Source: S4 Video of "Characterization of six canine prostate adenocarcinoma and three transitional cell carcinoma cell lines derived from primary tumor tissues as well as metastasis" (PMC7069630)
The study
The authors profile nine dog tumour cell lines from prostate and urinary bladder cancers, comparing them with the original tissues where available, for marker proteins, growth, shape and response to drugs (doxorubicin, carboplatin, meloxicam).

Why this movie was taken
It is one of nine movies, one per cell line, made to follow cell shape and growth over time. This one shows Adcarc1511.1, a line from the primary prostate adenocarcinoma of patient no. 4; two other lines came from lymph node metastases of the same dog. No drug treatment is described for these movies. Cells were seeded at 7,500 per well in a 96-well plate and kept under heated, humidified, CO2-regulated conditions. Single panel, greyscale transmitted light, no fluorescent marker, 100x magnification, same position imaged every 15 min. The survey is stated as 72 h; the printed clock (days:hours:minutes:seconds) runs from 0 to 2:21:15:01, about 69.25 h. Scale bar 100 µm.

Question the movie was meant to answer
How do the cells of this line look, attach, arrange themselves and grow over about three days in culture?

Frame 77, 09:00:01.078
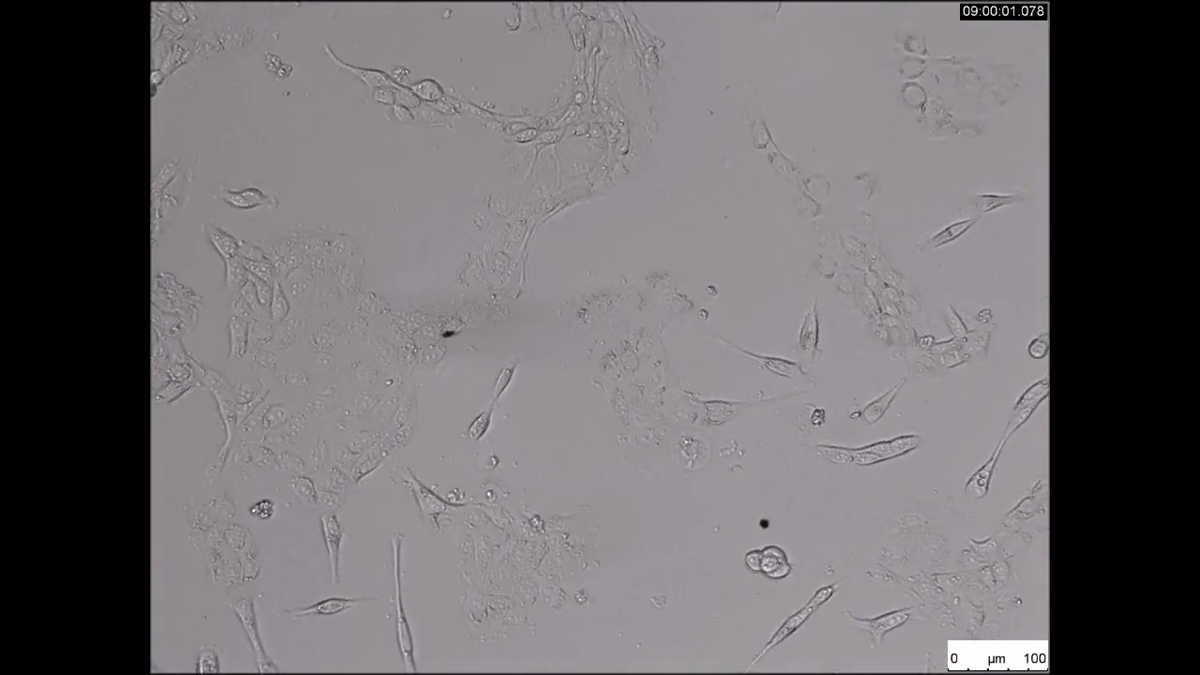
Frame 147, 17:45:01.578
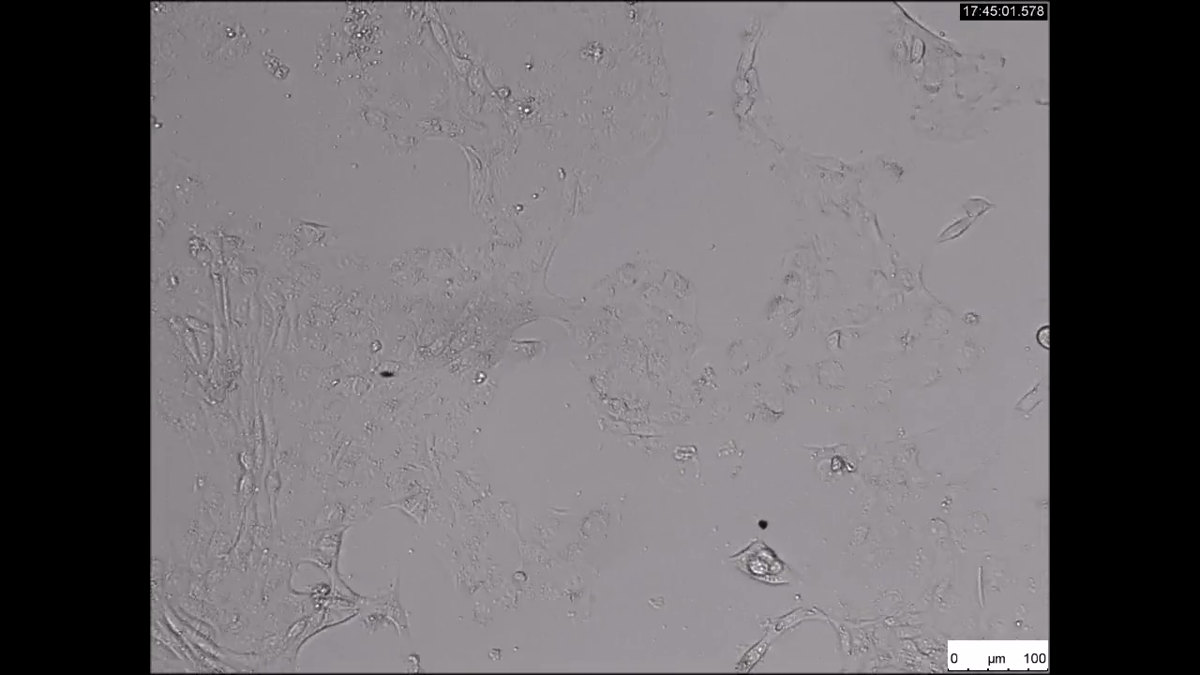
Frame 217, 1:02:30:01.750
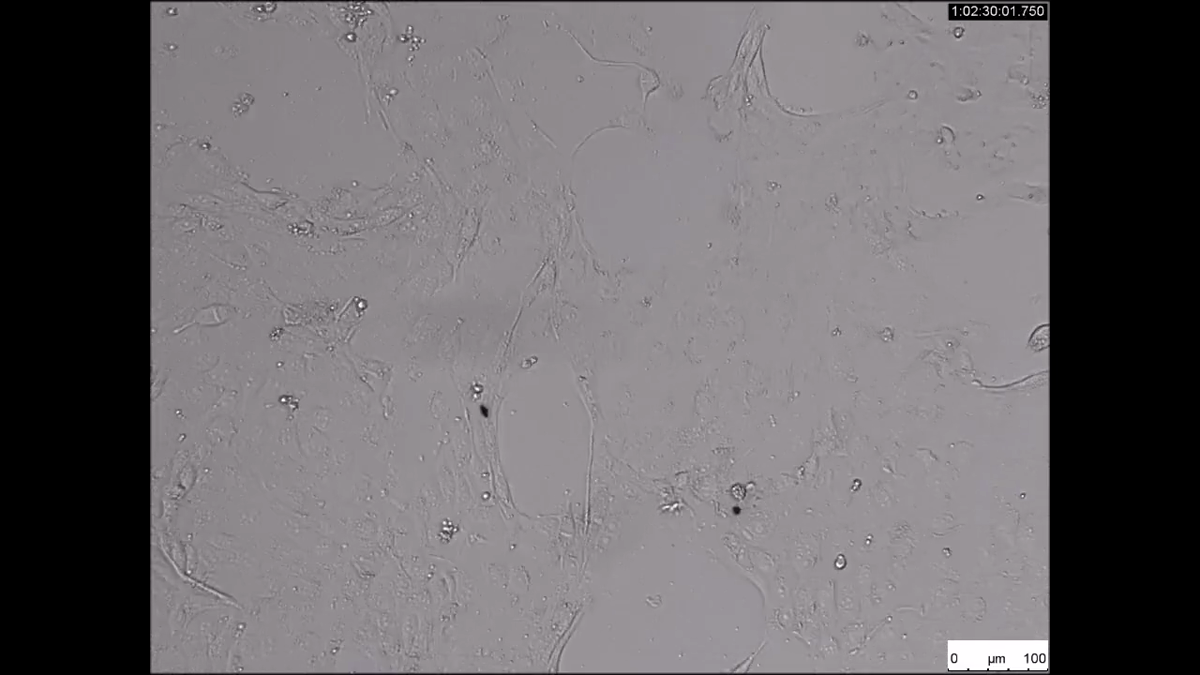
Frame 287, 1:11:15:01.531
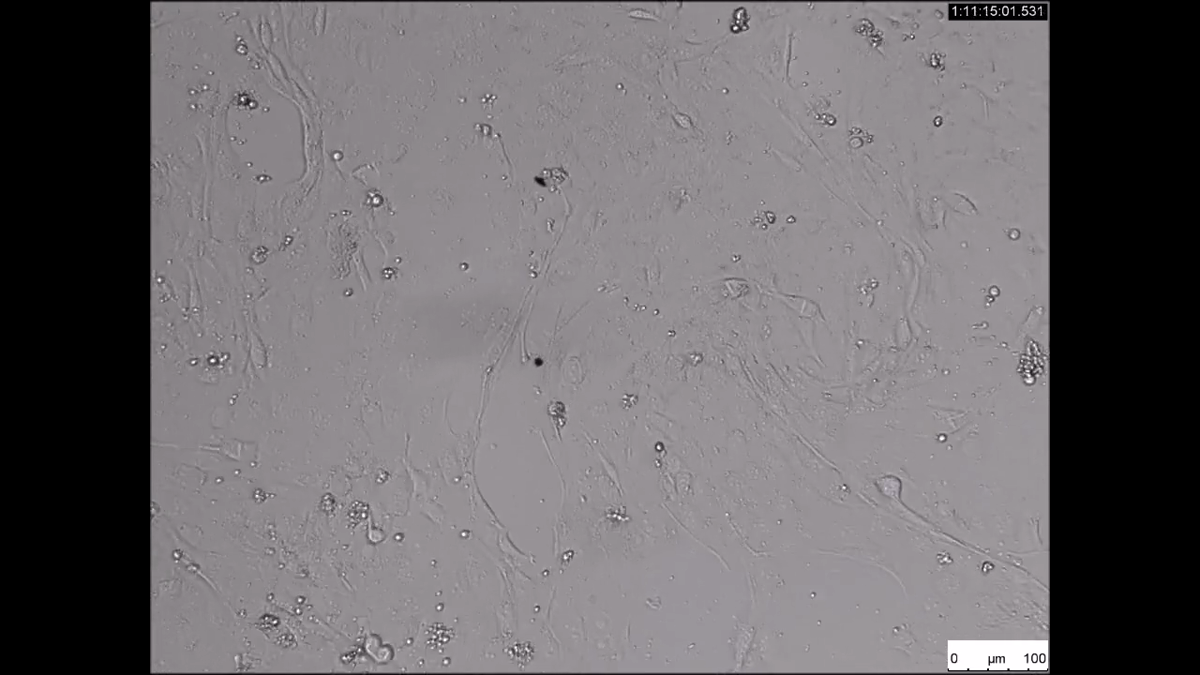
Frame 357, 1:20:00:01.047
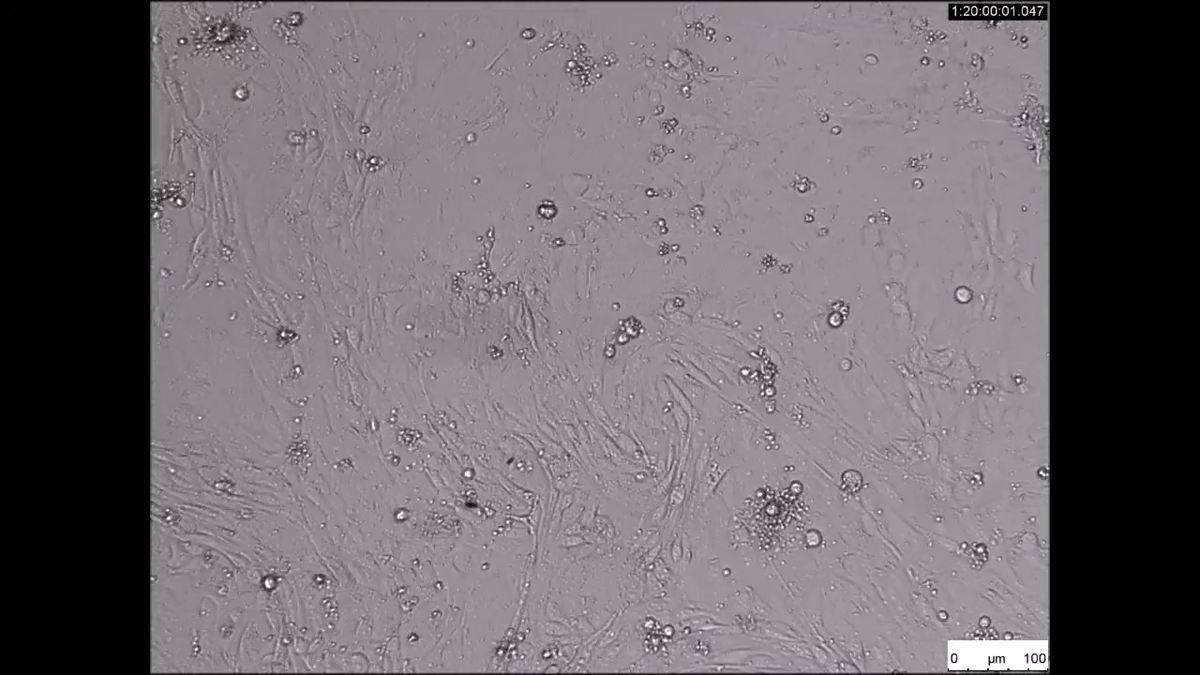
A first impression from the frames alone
Two tracers trace anticlockwise loops before the sheet closes, in the same sense as the later vortex. Seen: read by eye across the contact sheets, the elongated particle moves up and right to about 13 h, then left to about 19 h, then down to about 23-25 h. It moves right and up again to about 33 h, left across a second high point near 35-37 h, then far downward until about 48 h. The two high points are roughly a day apart and each excursion is larger than the last. The round particle stays still until cells reach it near 20 h. It then goes up and left, turns near 39 h, and moves down and then right, also anticlockwise as displayed. The vortex seen from 44 h (left side sinking, right side rising, top moving left) has the same sense. Inference: the vortex may not be a new state at confluence. It could be the amplified form of a slow circulation or oscillation present since the network stage. Possible causes are elastic-sheet oscillation, a fixed bias from well geometry, intrinsic cell chirality or, much more speculatively, a daily rhythm. With only two tracers and about two turns, chance is possible.

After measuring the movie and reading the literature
Early loop is local; the swirl builds later
Two dark specks carried by one sheet of dog prostate cancer cells do trace anticlockwise loops, but the first loop reports only the patch around one speck, while the swirl across the view builds gradually and is clear only after about 30 hours.

Tests that are missing come first. Replicate wells of this line do not exist in the paper's movies, mirroring cannot be checked, closure time was not measured, and a 23.5 h period cannot be tested with one interval and autocorrelation lags to 20 h. Everything below concerns one field.

The observation is real. The elongated particle has tops at 13.0 and 36.5 h with an anticlockwise course between, and the second loop is larger. The round particle stays put until about 20 h, then moves up-left and later down-right. Stage movement cannot make the first loop, because the round particle on bare plastic varied by only about 16 px then. Yet only 1 of 2 particles turns anticlockwise at 12-33 h; the round one turns clockwise, and the elongated one is clockwise before 12 h.

The two points do not represent the sheet. Image velocimetry, checked on a synthetic rotation, was used to carry 201 virtual tracers from 12 to 33 h. Of these, 44% turn anticlockwise. Near the elongated particle 75% of 20 do; beyond 350 µm 17% of 54 do. The first loop is therefore a local reversal. At 33-45 h, by contrast, 82% of 231 tracers turn anticlockwise. Flow persistence over 2 h rises from about 0.35 to 0.9 near 28 h, and whole-field curl peaks at 0.14 per hour at 42-45 h before turning weakly negative after 60 h.

Several measurements go the other way. Fitted curl is positive in all 17 three-hour bins from 9 to 60 h, although its size before 21 h is no greater than the negative values at 0-9 h. Strongly turning tracers lean anticlockwise early (23% against 9% at 12-24 h), and 60% of 236 turn that way at 20-32 h. The flow layout correlates with the vortex at 0.27-0.66 between 20 and 36 h, and correlation length barely changes. Local curl balance does not discriminate. So I give 70% to a local early loop plus a later, gradually built vortex, and 20% to a weak same-sense circulation from about 20 h.

In five movies of other lines, none reaches comparable curl, and 12 of 25 time windows are mostly anticlockwise, so no shared sense appears.

The source passages read describe cobblestone monolayers, not flow. Epithelial swirls are known, and keratinocyte vortices occur with either sense equally often. The cause here (coordinated motility, elasticity or chance sense) is inference and untested. This is a new case of a known kind.

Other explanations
1) Slow circulation from the network stage, later amplified. For and against as above. From about 10 h: about 5%, since distant tracers and the round particle turn the other way. A weak same-sense circulation from about 20 h, with gaps still present, is not excluded: about 20%.
2) Elastic-sheet oscillation of about 23 h. For: two tops 23.5 h apart; flow reversals. The test is missing: autocorrelation ran only to 20 h lag (values from 12 h 0.05-0.34, with 0.34 at 16 h; from 20 h rising to 0.46), and one interval cannot give a period. About 4%; cannot tell.
3) Intrinsic chirality or fixed well bias. Against: opposite sign late in the same field, 12 of 25 windows anticlockwise elsewhere. Those are other lines; replicate wells and mirroring could not be checked. About 3%.
4) Daily rhythm: no evidence, not testable here; under 1%.
5) Stage drift as the cause of the loops: excluded before 20 h by the round particle, unlikely later; under 2%.

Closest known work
Nearest: PMC11023523 (opened at passages). Keratinocyte monolayers form vortex-antivortex pairs; a persisting central vortex is clockwise or counterclockwise with equal probability. Same: a large vortex beside an opposite-sign region. Differs: growth-factor-triggered confluent keratinocytes.
PMC7075903 (opened at passages): uncoordinated persistent motility plus elasticity suffices for swirl-like correlations, tested on confluent corneal cells on plastic. Differs: statistical, not one vortex's history.
PMC7757824 and PMC7314837 (search abstracts only): swirls in spreading monolayer models; swirls and oscillations as general observations. No swirl paper on canine prostate lines turned up.
Left as new: only the case, one field of one canine line, with a roughly day-long vortex and its gradual onset.

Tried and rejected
Phase correlation as stage registration: it follows cell flow later, so not used. Balance of positive and negative local curl as evidence against early circulation: dropped, since it is similar during the vortex. Autocorrelation as a test of a 23.5 h period: dropped, since lags stopped at 20 h. Round-particle positions after about 44.5 h discarded. One script failed and was rerun as a check. PIV on bare plastic before about 20 h is partly noise; at 4-12 h only 26 tracers qualify (73% anticlockwise). Not run: permutation null for pattern correlation, closure time, replicate wells.

